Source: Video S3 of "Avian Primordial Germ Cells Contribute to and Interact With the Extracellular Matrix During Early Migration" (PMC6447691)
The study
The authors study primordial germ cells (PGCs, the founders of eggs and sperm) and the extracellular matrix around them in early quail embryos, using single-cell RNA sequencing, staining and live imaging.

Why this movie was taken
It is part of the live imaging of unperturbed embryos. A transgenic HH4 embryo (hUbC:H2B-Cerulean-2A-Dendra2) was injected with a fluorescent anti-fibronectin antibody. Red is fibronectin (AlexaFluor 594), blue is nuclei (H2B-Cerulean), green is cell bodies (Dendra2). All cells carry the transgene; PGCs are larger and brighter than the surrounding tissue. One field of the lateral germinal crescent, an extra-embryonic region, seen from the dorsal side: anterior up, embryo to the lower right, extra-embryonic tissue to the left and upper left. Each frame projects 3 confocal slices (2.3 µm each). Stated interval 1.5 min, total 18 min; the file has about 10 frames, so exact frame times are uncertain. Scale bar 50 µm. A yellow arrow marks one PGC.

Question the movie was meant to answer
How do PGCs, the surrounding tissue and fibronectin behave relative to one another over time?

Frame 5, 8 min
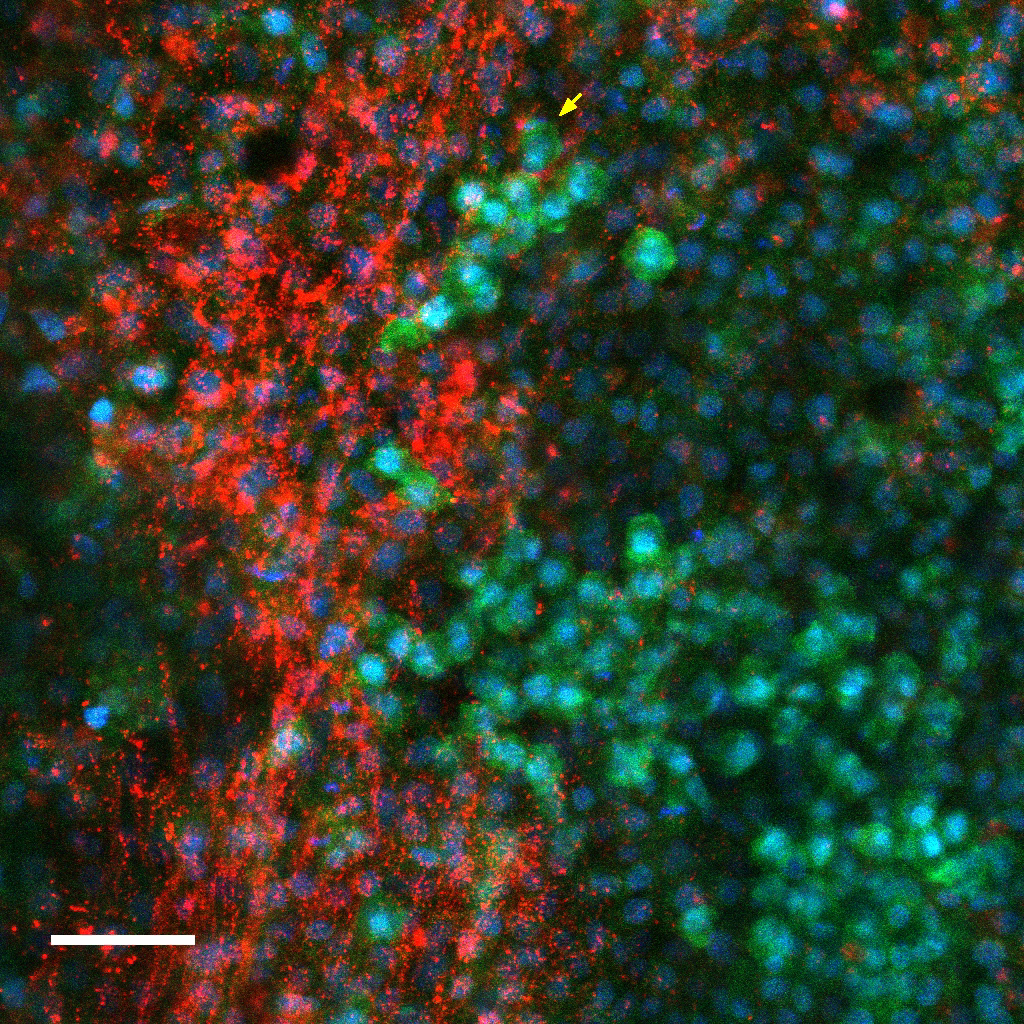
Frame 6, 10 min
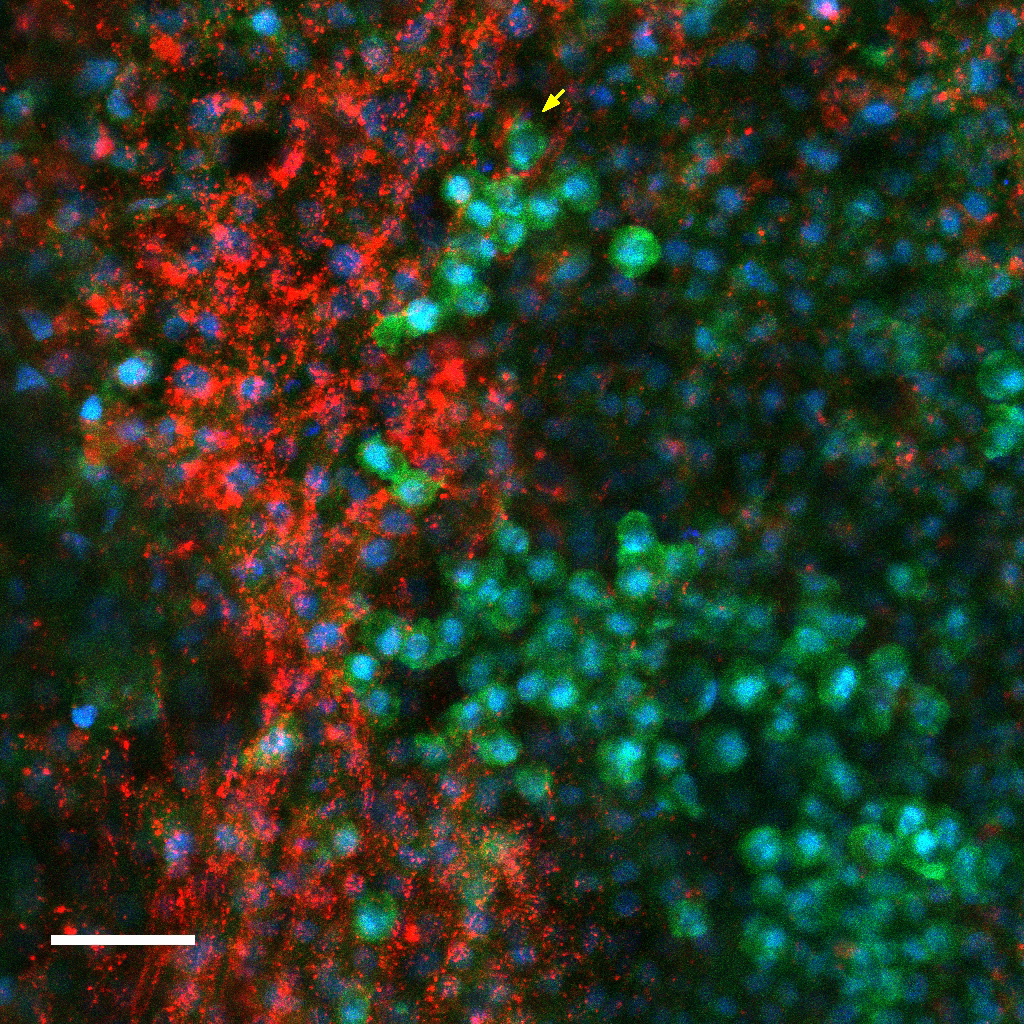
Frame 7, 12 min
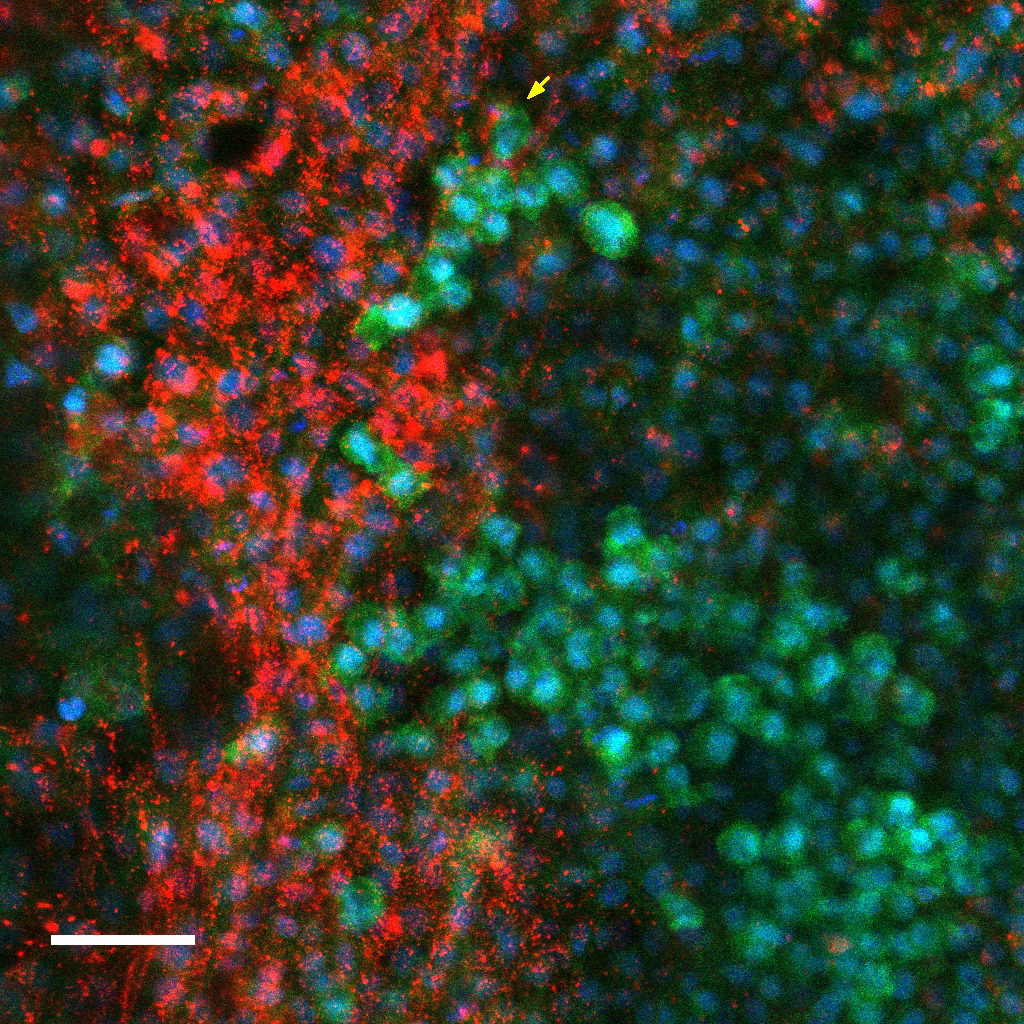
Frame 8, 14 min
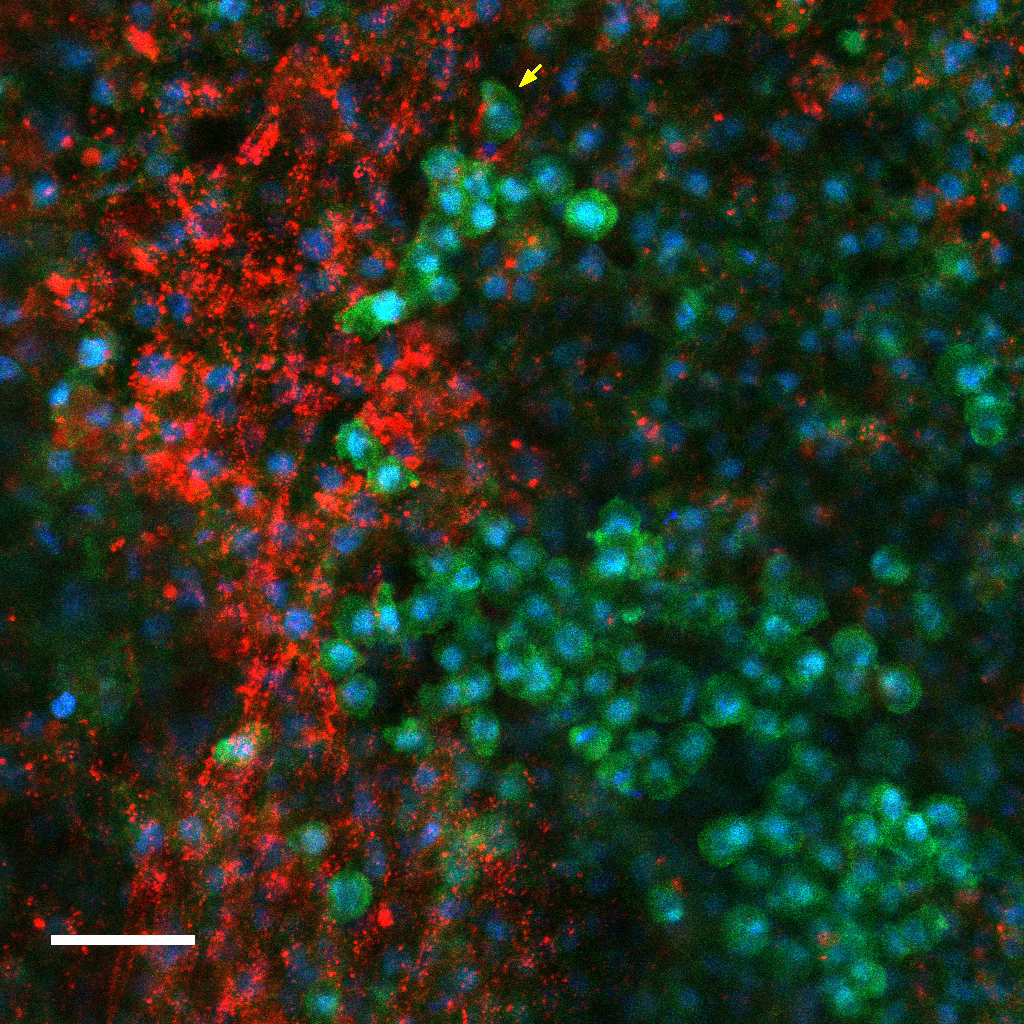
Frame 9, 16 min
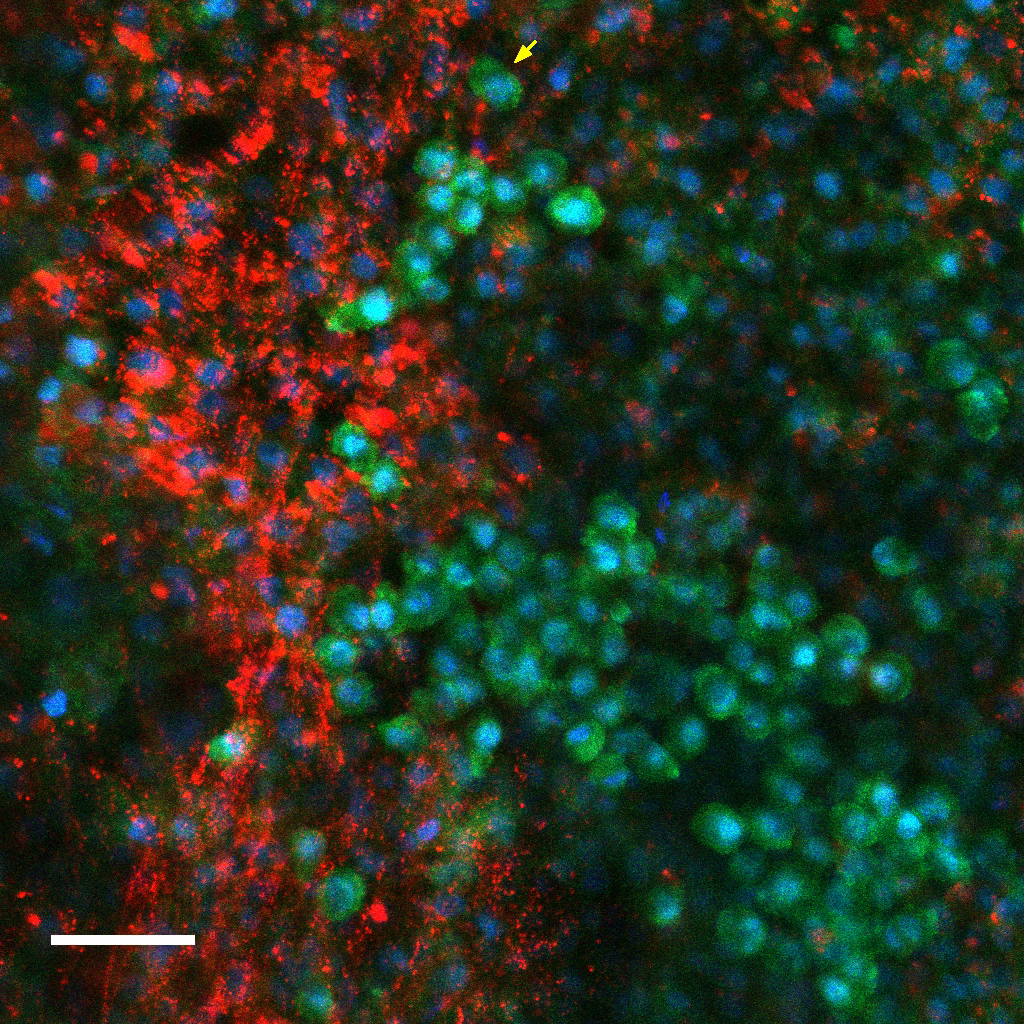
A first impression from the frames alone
A PGC leaves its cluster and fibronectin cup in a short anterior run after holding a forward lobe without advancing. Seen: at 8-12 min the PGC sits in the cup with cytoplasm anterior of its nucleus and makes no net advance. At 14-16 min it leaves through the open end, then slows at 18 min. The strands stay with the cluster, and the PGC's excess travel relative to them is about 17-20 µm. Known: zebrafish PGCs alternate runs and tumbles and move by blebs. Inference: polarity alone does not start movement here; release from neighbours, or a rise in contractility, may be the limiting step. The strands could act as a passive funnel rather than a track.

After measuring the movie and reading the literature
Germ cell dwells, then runs from fibronectin cup
In one quail embryo, one germ cell at the tip of its cluster stayed almost still in a fibronectin-lined pocket, then moved about 20 µm out of the open side within three frames and slowed, while the pocket stayed with the cluster.

What cannot be tested comes first. The movie shows nuclei, cell bodies and fibronectin in one thin moving section. It cannot say whether release from neighbours, a rise in contractility, or the shape of the matrix set the moment of departure.

What is seen is one event in one embryo. The arrowed germ cell leaves its cluster. Between frames 2 and 7 its centre stays 10.4-11.6 µm anterior of the point where two fibronectin strands meet; it then stands at 16.7, 25.4 and 29.7 µm. With local tissue flow removed, its steps in frames 3-7 are 0.9-1.7 µm, within somatic scatter; the last three are 5.3, 7.9 and 3.7 µm, above it. Two cluster neighbours do not run in those frames. The strands stay with the cluster. A continuous outline argues against a different cell.

Some measurements narrow this. The first two steps, 3.4 and 2.9 µm, also exceed scatter, so the quiet period is frames 3-7. The last step is still above scatter, so the stop rests on Video 4, where probably the same cell stays near its strand. Outline area falls late, so depth changes too. The forward lobe is overlain by a metaphase-like plate in frames 4-7, although green signal suggests that much of the lobe is the germ cell's own. Held polarity is therefore only partly shown. Frames may be missing, so I give no speeds per minute.

The best explanation is an ordinary intermittent run. Detachment of germ cells from a cluster by rear contraction is established in flies, and run-pause polarity cycles in zebrafish. The funnel idea is untested; cup narrowing comes with or after exit. No second dwell-and-exit was found in four other movies, but the search was not exhaustive.

The source paper reports this event: a rapidly moving PGC rounds the end of a fibronectin fibril and stops along a second band. None of its captions assigns a figure to this movie; Figures 5 and 10, which I opened, show other cells. What is added is the measured dwell and the flow correction.

The most novel reading is that a mitosis at the mouth of the pocket timed the exit, as division of one cell admits macrophages in flies. The order fits in 1 of 1 exit. Against it, another nearby cell divides with no exit beside it, anaphase is not seen, the plate vanishes as the focus deepens, and a faint streak moves with the germ cell. I give it 0.06. This is a real, already described event whose mechanism is untested.

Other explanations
1. Section or flow artefact, or a different cell entering. About 0.05. For: focus drifts deeper; outline area changes. Against: 19-23 µm lateral excess over strands and cluster in the same slab, continuous outline. Missing test: full-depth stack.

2. Passive expulsion by a closing cup. About 0.06. For: gap 12 µm above the apex about 18-21 µm in frames 3-7, then 17.7 and 16.0 µm in frames 8-9. Against: narrowing comes with or after exit; the profile failed in frame 10. Missing test: strand cutting.

3. Exit timed by a neighbouring mitosis. About 0.06. For: 1 of 1 exit follows a metaphase-like figure at the cup mouth that is gone or a faint streak at frame 8. Against: a second cell about 18 µm to the left goes through metaphase to division in frames 1-6 with no exit beside it; anaphase of the mouth cell is never seen; its layer is unknown; focus deepens at that moment; the faint frame 8 streak moves forward with the PGC front. Missing test: full-depth, repeated events.

4. Active following of fibronectin. About 0.05. For: the cell passes the left strand and ends near matrix. Against: the source paper found qualitative motility unchanged after beta1-integrin blocking.

Remainder: unresolved mixtures.

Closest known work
Nearest: PMC6447691 (opened, source): same cell, run and stop described in words. Left as new: only the measured dwell and flow-corrected size of one run.

PMC7479147 (opened, passages): Drosophila PGC cluster dispersal; polarity and rear myosin contraction pull on contacts until release, and transient unguided pulling fails. Same: contractile threshold for detachment, the reader's inference. Differs: species and tissue, tested with reporters and mutants.

PMC8260996 (opened, passages; review): zebrafish PGC blebs, loss and regain of polarity with tumbling, lower E-cadherin at migration onset. Differs: no fibronectin pocket.

PMC10110502 (opened, passages): neighbour cortical tension changes zebrafish PGC blebbing. Differs: not division.

PMC9271085 (opened; commentary on Akhmanova 2022, original not opened): division of one ectodermal cell lets a pioneer Drosophila macrophage enter. Closest to the mitosis reading; different cell, species and barrier.

PMC3863412 (abstract only): adhesive properties of Xenopus PGCs before and during migration.

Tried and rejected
Frame duplication: consecutive frames differ and the field drifts 8-20 px per step. Automatic PGC step search in the main movie and Videos 4 and 6: about 6-12% of linked steps exceeded 5 µm, but the largest were mostly edge or implausible links, so it neither supports nor excludes runs elsewhere and no frequency or rarity is claimed. Cup narrowing: modest, failed in frame 10. Nucleus centroid in frames 5-7: biased by an overlapping nucleus, so the outline is preferred. Dropped-frame timing: flow suggests it, aligned correlation does not. The idea that the forward lobe shows held polarity: not cleanly separable from the overlying dividing cell.

